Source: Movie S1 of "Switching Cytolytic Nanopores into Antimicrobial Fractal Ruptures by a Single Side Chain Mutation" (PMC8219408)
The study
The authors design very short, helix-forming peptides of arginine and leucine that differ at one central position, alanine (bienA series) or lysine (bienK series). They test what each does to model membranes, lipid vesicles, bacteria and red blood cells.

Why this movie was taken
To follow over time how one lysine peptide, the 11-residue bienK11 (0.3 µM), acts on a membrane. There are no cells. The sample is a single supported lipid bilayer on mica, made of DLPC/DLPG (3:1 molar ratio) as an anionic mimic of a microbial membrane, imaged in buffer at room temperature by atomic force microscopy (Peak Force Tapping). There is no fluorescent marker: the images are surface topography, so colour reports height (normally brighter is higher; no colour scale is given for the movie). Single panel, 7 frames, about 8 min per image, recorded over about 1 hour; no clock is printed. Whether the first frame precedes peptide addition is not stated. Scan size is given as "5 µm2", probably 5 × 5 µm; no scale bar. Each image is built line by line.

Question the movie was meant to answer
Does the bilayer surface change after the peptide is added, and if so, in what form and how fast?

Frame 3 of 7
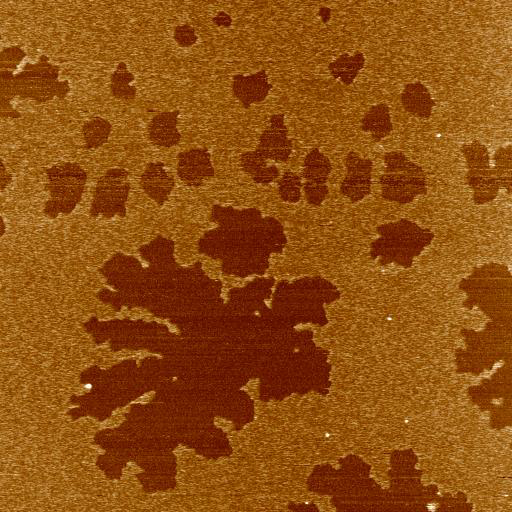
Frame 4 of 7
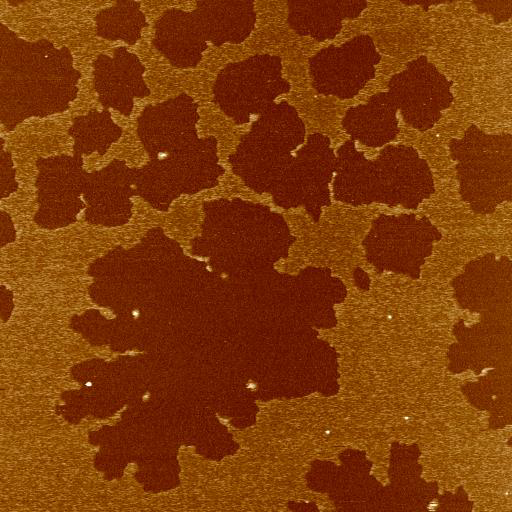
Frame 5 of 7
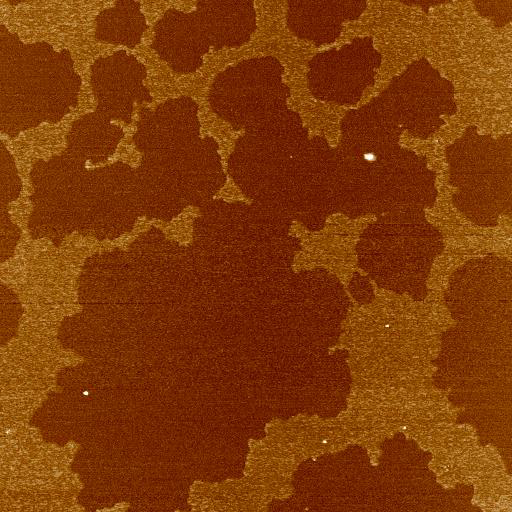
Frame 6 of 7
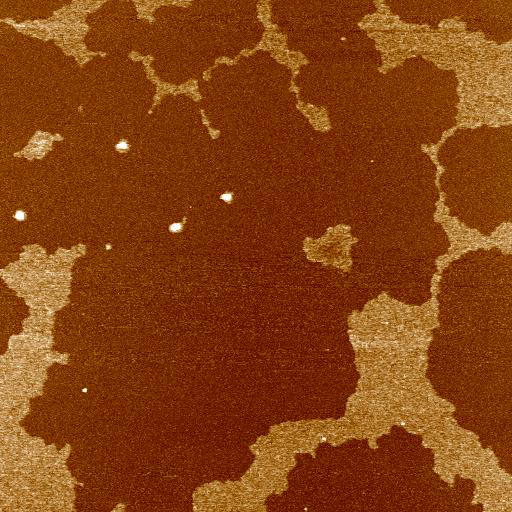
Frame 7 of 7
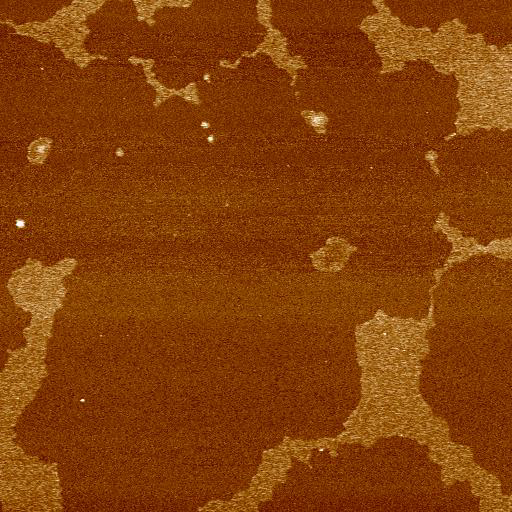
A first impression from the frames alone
Tall remnants form at former wall junctions and shrink in place. Frames: the four tall piles in frame 6 lie at or very near places where frame 5 had a wall piece or wall junction. In frame 7 smaller specks remain close to about three of those places once the common image drift is allowed for. A faint speck also seems to remain in frame 6 near the large frame 5 aggregate. Inference: each wall collapses locally into one pile, which then loses material while anchored, as expected for gradual solubilisation or spreading of peptide-lipid. This weakens the notes' alternative that the tip sweeps piles away. The faint specks are near the detection limit.

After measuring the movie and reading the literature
Last membrane scraps bunch into dots, then shrink
As a short antimicrobial peptide strips the top layer off a flat artificial membrane, small tall dots appear exactly where the last bridges of that layer had been (4 of 4 main dots), and eight minutes later all four are still in place but three have shrunk strongly.

What cannot be settled comes first. No image shows a pile forming, there is no unscanned area, no rinse and no height scale, so cause and composition are untested.

The peptide removes the upper layer of the membrane as spreading low patches; the layer falls from about 70% of the field in frame 3 to 17% in frame 7. The finding concerns the last bridges between patches.

The observation holds. All four main piles of frame 6 stand where frame 5 had wall, whatever small drift is assumed, while only 18% of that floor had been wall. The same happens one image later: 6 of 6 new compact blobs in frame 7 stand on layer present in frame 6, two of them inside islets that still remain. The frame 5 aggregate also stood on earlier wall. In frame 7 all four piles have a remnant within 3 px of the place predicted from layer edges alone; none of about 5,000 random shifts matched more than two. The frame 5 aggregate left a faint fixed speck as well.

Shrinking is 3 of 4. Cut at the same height, three piles lost 71-84% of their volume; the fourth lost 30%, no more than a fixed speck that lost 27%. That these are wall junctions is only weakly supported: the sites are fairly wide parts of the wall (70th-91st percentile), and a stronger figure in my first test was biased.

The interpretation is partly supported. There is enough nearby material, since each pile equals about 18-37% of the wall volume lost around it. But 'each wall collapses into one pile' is wrong as a rule: 4 of the 8 largest lost pieces have no main pile, and most lost layer was far from one. Seven bright features in frame 4 vanished by frame 5 with no clear remnant. Sweeping of whole piles by the tip is disfavoured; gradual wear by scanning is not. Sticking of aggregates from solution to leftovers remains possible.

The paper does not mention the piles. Figure S14 prints frames 4, 5 and 7 and skips frame 6. The nearest known case is alamethicin, where aggregates left after bilayer removal gradually leave the mica, perhaps helped by the tip (PMC8465339). What is added is matching each pile to a wall seen just before and following it in place, in one movie. It is a modest, real result with an open mechanism.

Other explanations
1. Tip-assisted wear of loosely held aggregates that leaves a stuck stub (about 22% as main cause of shrinkage). For: raised for similar particles in PMC8465339; seven frame 4 features vanish without clear residue. Against hopping or sweeping of whole piles: residues within 3 px, line centroids steady to about 3 px over 7-9 lines, width ratio along the scan line 1.08-1.30, stated force below 100 pN. Gradual wear is not excluded.

2. Aggregates or vesicles from solution sticking to leftovers (about 13%). For: specks occur in other bienK images; 8 min gaps hide each birth. Against: 4 of 4 main and 6 of 6 later blobs fall on layer that was there just before, though preferential sticking to leftovers would give the same.

3. Pre-existing pinning points exposed when the layer leaves (about 8%). For: small residues stay fixed. Against: sites stood at only 1.0-1.4 steps just before for 5 of 6 new frame 7 blobs, and volumes change a lot.

4. Display artefact (about 2%). Colour range changes between frames, but the loss survives normalising to each frame's step and equal clipping.

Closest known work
Nearest: PMC8465339 (passages opened). Alamethicin on supported PC bilayers, AFM over hours: islands of lipid shrink and leave; at higher dose only particles, 'likely lipid or peptide-lipid aggregates', remain, and most gradually leave the mica, with possible tip help. Same: aggregates as residue, gradually lost. Left as new here: each pile is placed on a named wall seen one image earlier and followed in place, in a single-leaflet rupture of an anionic bilayer.

PMC12735085 (passages opened): Pep-1 on POPC and POPC/POPS. Edge erosion, and particles on rims read as 2D complexes becoming 3D aggregates. Differs: rising doses, and particles not followed as they shrink.

PMC11783366 (passages opened): S100A8 removes anionic bilayer from edges, detergent-like; no matching piles in the passages read.

PMC10672887 (passages opened): CM15, images at about 8 min; stable or resealing defects; no matching piles in the passages read.

PMC5102442 (abstract only): pinning sites in floral and fractal ruptures of double bilayers; relevant to the pinning rival.

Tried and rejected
First registration used two piles as anchors, which is circular; redone from layer edges with the same result. A check crashed after the registration and was finished in a check. Whole-patch correlation and automatic registration of 3 to 4 and 5 to 6 gave implausible shifts in growing regions, so 3 to 4 was not used and the 5 to 6 wall test was instead run over all plausible shifts. First wall-width test compared a local maximum with single pixels; corrected in a check to a much weaker result. First volumes compared clipped with unclipped piles; redone with equal clipping. Seven frame 4 features: no clear residue in frame 5. Small frame 6 speck (108,247): weak residue (p = 0.016), not counted. Absolute nanometres not attempted, since the movie has no colour scale.

